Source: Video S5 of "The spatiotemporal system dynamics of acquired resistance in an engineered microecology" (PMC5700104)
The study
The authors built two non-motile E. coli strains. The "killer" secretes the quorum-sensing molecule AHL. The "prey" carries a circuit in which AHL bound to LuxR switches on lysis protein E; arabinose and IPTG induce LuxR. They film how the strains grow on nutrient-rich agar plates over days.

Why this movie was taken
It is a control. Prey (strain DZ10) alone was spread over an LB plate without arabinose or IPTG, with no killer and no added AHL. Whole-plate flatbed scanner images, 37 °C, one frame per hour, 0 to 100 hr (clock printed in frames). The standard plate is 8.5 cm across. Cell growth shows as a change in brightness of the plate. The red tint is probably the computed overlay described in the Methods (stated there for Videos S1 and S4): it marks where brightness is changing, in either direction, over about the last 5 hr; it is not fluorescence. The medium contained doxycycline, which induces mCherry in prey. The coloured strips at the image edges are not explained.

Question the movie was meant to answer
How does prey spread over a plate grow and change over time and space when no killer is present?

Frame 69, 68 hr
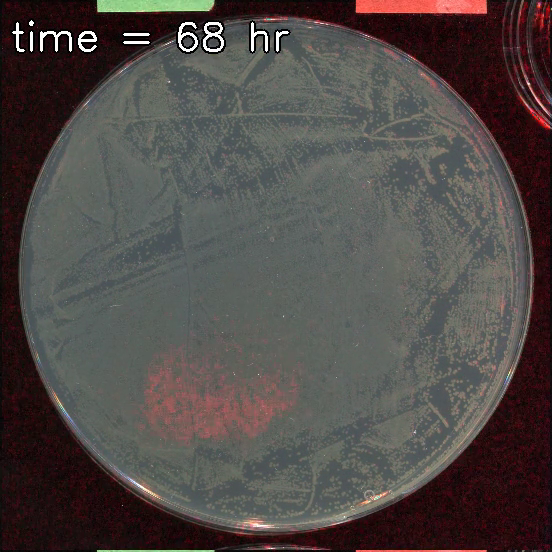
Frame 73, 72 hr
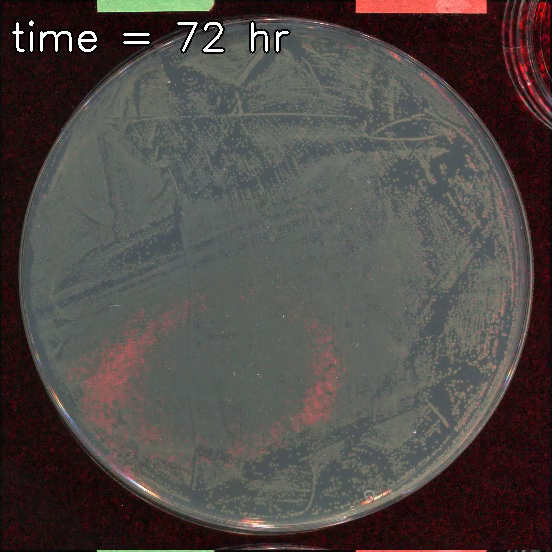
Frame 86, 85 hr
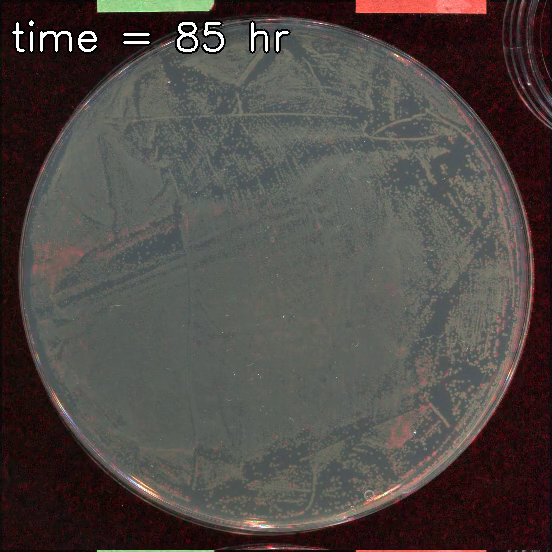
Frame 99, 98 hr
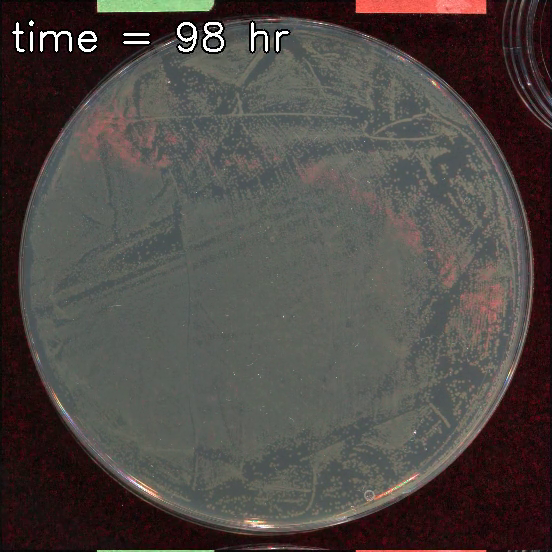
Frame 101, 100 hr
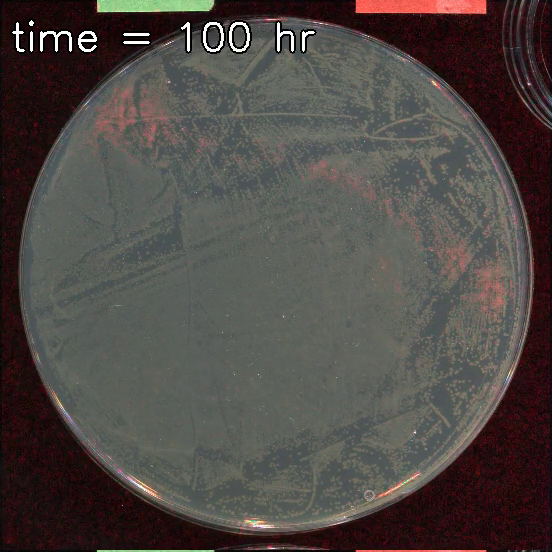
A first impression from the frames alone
A travelling dimming wave crosses a prey-only lawn about two days after fast growth ended. Seen: a patch of recent change appears at about 66 hr, opens into a ring by 71-72 hr, then becomes a broken arc still moving at 100 hr. Notes measured a loss of roughly an eighth of the prey signal at 1-3 mm per hour, while film and colonies stay in place. Known: non-motile E. coli widen far more slowly, so this cannot be growth. Inference: the wave reports a change of state in starved cells or their film, such as a chemical relay (for example alkaline waste from amino-acid use), partial lysis passed on by released material, cell shrinkage, or a drying front. No killer, AHL or inducer was added. Dimming rings on killer plates such as Video S4 therefore need not by themselves report AHL killing.

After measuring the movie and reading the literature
Dimming wave in prey-only lawn, already reported
In one film of engineered E. coli grown without its killer strain, a dimming and yellowing front starts in one spot about two days after fast growth ends and sweeps the plate at roughly 1-3 mm per hour; it is real, but the authors already reported it and say they do not know its cause.

What cannot be settled comes first. No published data test whether cells die at this front: there is no viability count, pH, phage check, unseeded or humidified plate, or lawn without the circuit. Cause and mechanism remain inference.

The movement itself is real, in the 1 prey-only, uninduced movie available. In green and blue, where the red overlay is nearly absent, a patch dims at 64-68 hr, opens into a ring by 72 hr and moves as one arc until 100 hr. Local speed is 1.6 mm/hr at the median (0.97-2.98 over 206 windows), slowing from 2.6 to 1.3 mm/hr. Green loses about 14% of its growth gain and blue about 40%, so the lawn both dims and yellows. Within small windows, places that grew more lose more green in 32 of 34, against 8 of 34 before the wave. That ties the change to cells. It is not clean: over the middle of the growth range green loss is flat, and blue falls even on nearly bare ground.

Other movies: 2 of 5 opened (S4 and S9, susceptible prey plus killer) show a front of the same sign. S4's overlay-free half shows a similar colour change and pace. In 2 of 2 movies of prey with a disrupted lysis gene (S6, S7) the red rings are brightening, with green up about 6 levels, and the overlay hides this because it ignores sign. No travelling green dimming follows. Against a simple contrast, S6 has a weak green fall near 48 hr at nearly the same time everywhere, and 32% of its pixels drop by more than 1.5 levels at some point. S3 ends too early to test. In the authors' table, waves occur in 8 of 9 uninduced plates of susceptible or sensitive-derived prey, 0 of 2 with resistant prey and 0 of 5 induced plates.

Partial lysis of crowded, starving prey through a leaky lysis gene is the best reading (about 45%). A change of state unrelated to the circuit follows (about 35%); drying, contaminants and artefact are less likely. The missing control is gene-disrupted prey alone.

The finding is not new. The paper's text, Table S1 and Fig. S3 report this wave for this movie, note that no killer is needed, propose density-linked lysis or promoter leakiness, and state that the cause is unknown. The first reader's caution about rings and AHL follows from the authors' own words. What is added here is the speed, the sign and colour, the local link to growth, and the brightening rings in S6 and S7. The nearest other paper opened, PMC3127821, shows signal-triggered lysis and mutant regrowth in liquid, without a wave in the passages read.

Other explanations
(a) Circuit-independent change of state in a starved lawn (alkalinisation, oxygen or nutrient exhaustion, pigment or reporter change, cell shrinkage): about 35%. For: yellowing, blue loss even on sparse ground, slow blue loss and the weak S6 green fall in resistant prey. Against: no travelling green front in S6/S7 to 100 hr. (b) Drying front: about 8%. For: no unseeded plate; diffuse blue loss. Against: local link to biomass, off-centre start, no front on S6/S7 over the same time. (c) Contaminant or phage: about 7%. For: random single origin. Against: recurs on S4 and S9 with the same sign; stationary lawns usually support poor plaque growth (established knowledge); not tested. (d) Scanner or overlay artefact: about 3%. Against: moving front in raw-like channels, and in the overlay-free S4 panel. (e) AHL from accidental killer contamination: about 2%. No killer or AHL was added by design; not testable from the film.

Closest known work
PMC5700104 (opened): the source paper; same plate, same wave, same caveat that it occurs without the killer. Left as new: measured speed, sign, colour, local biomass link. PMC3127821 (opened by keyword): HSL-inducible phage lysis device in E. coli; same idea of signal-triggered lysis followed by regrowth of mutants that no longer lyse; differs in being measured in liquid wells, with no spatial wave in the passages read. PMC5333884 (opened by keyword): pH and Bacillus subtilis colony shape; growth of motile colonies, not dimming of a static lawn. PMC7108739 (not opened, abstract opening only): phage lysis patterns with motile hosts. No other report of a dimming front in a non-motile stationary E. coli lawn turned up in checks (open titles and abstracts only).

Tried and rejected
Lamp or scanner drift. Overlay-only effect. Exact repeated frames. A second front from the top rim: 6-hr differences show a broad slow decline there, one front. Biomass link as a by-product of position: retested inside small windows with a pre-wave null; held for green (32/34 against 8/34), weaker for blue (30/34 against 22/34). Red rings in S6/S7 as the same wave: rejected by sign, green rises 5.8-6.8 levels. Those rings run outward from the killer at about 1.4 mm/hr from 24 to 34 hr in both movies; if they follow killer AHL (inference, untested) the authors' remark that the wave is probably too fast for AHL diffusion is weakened.

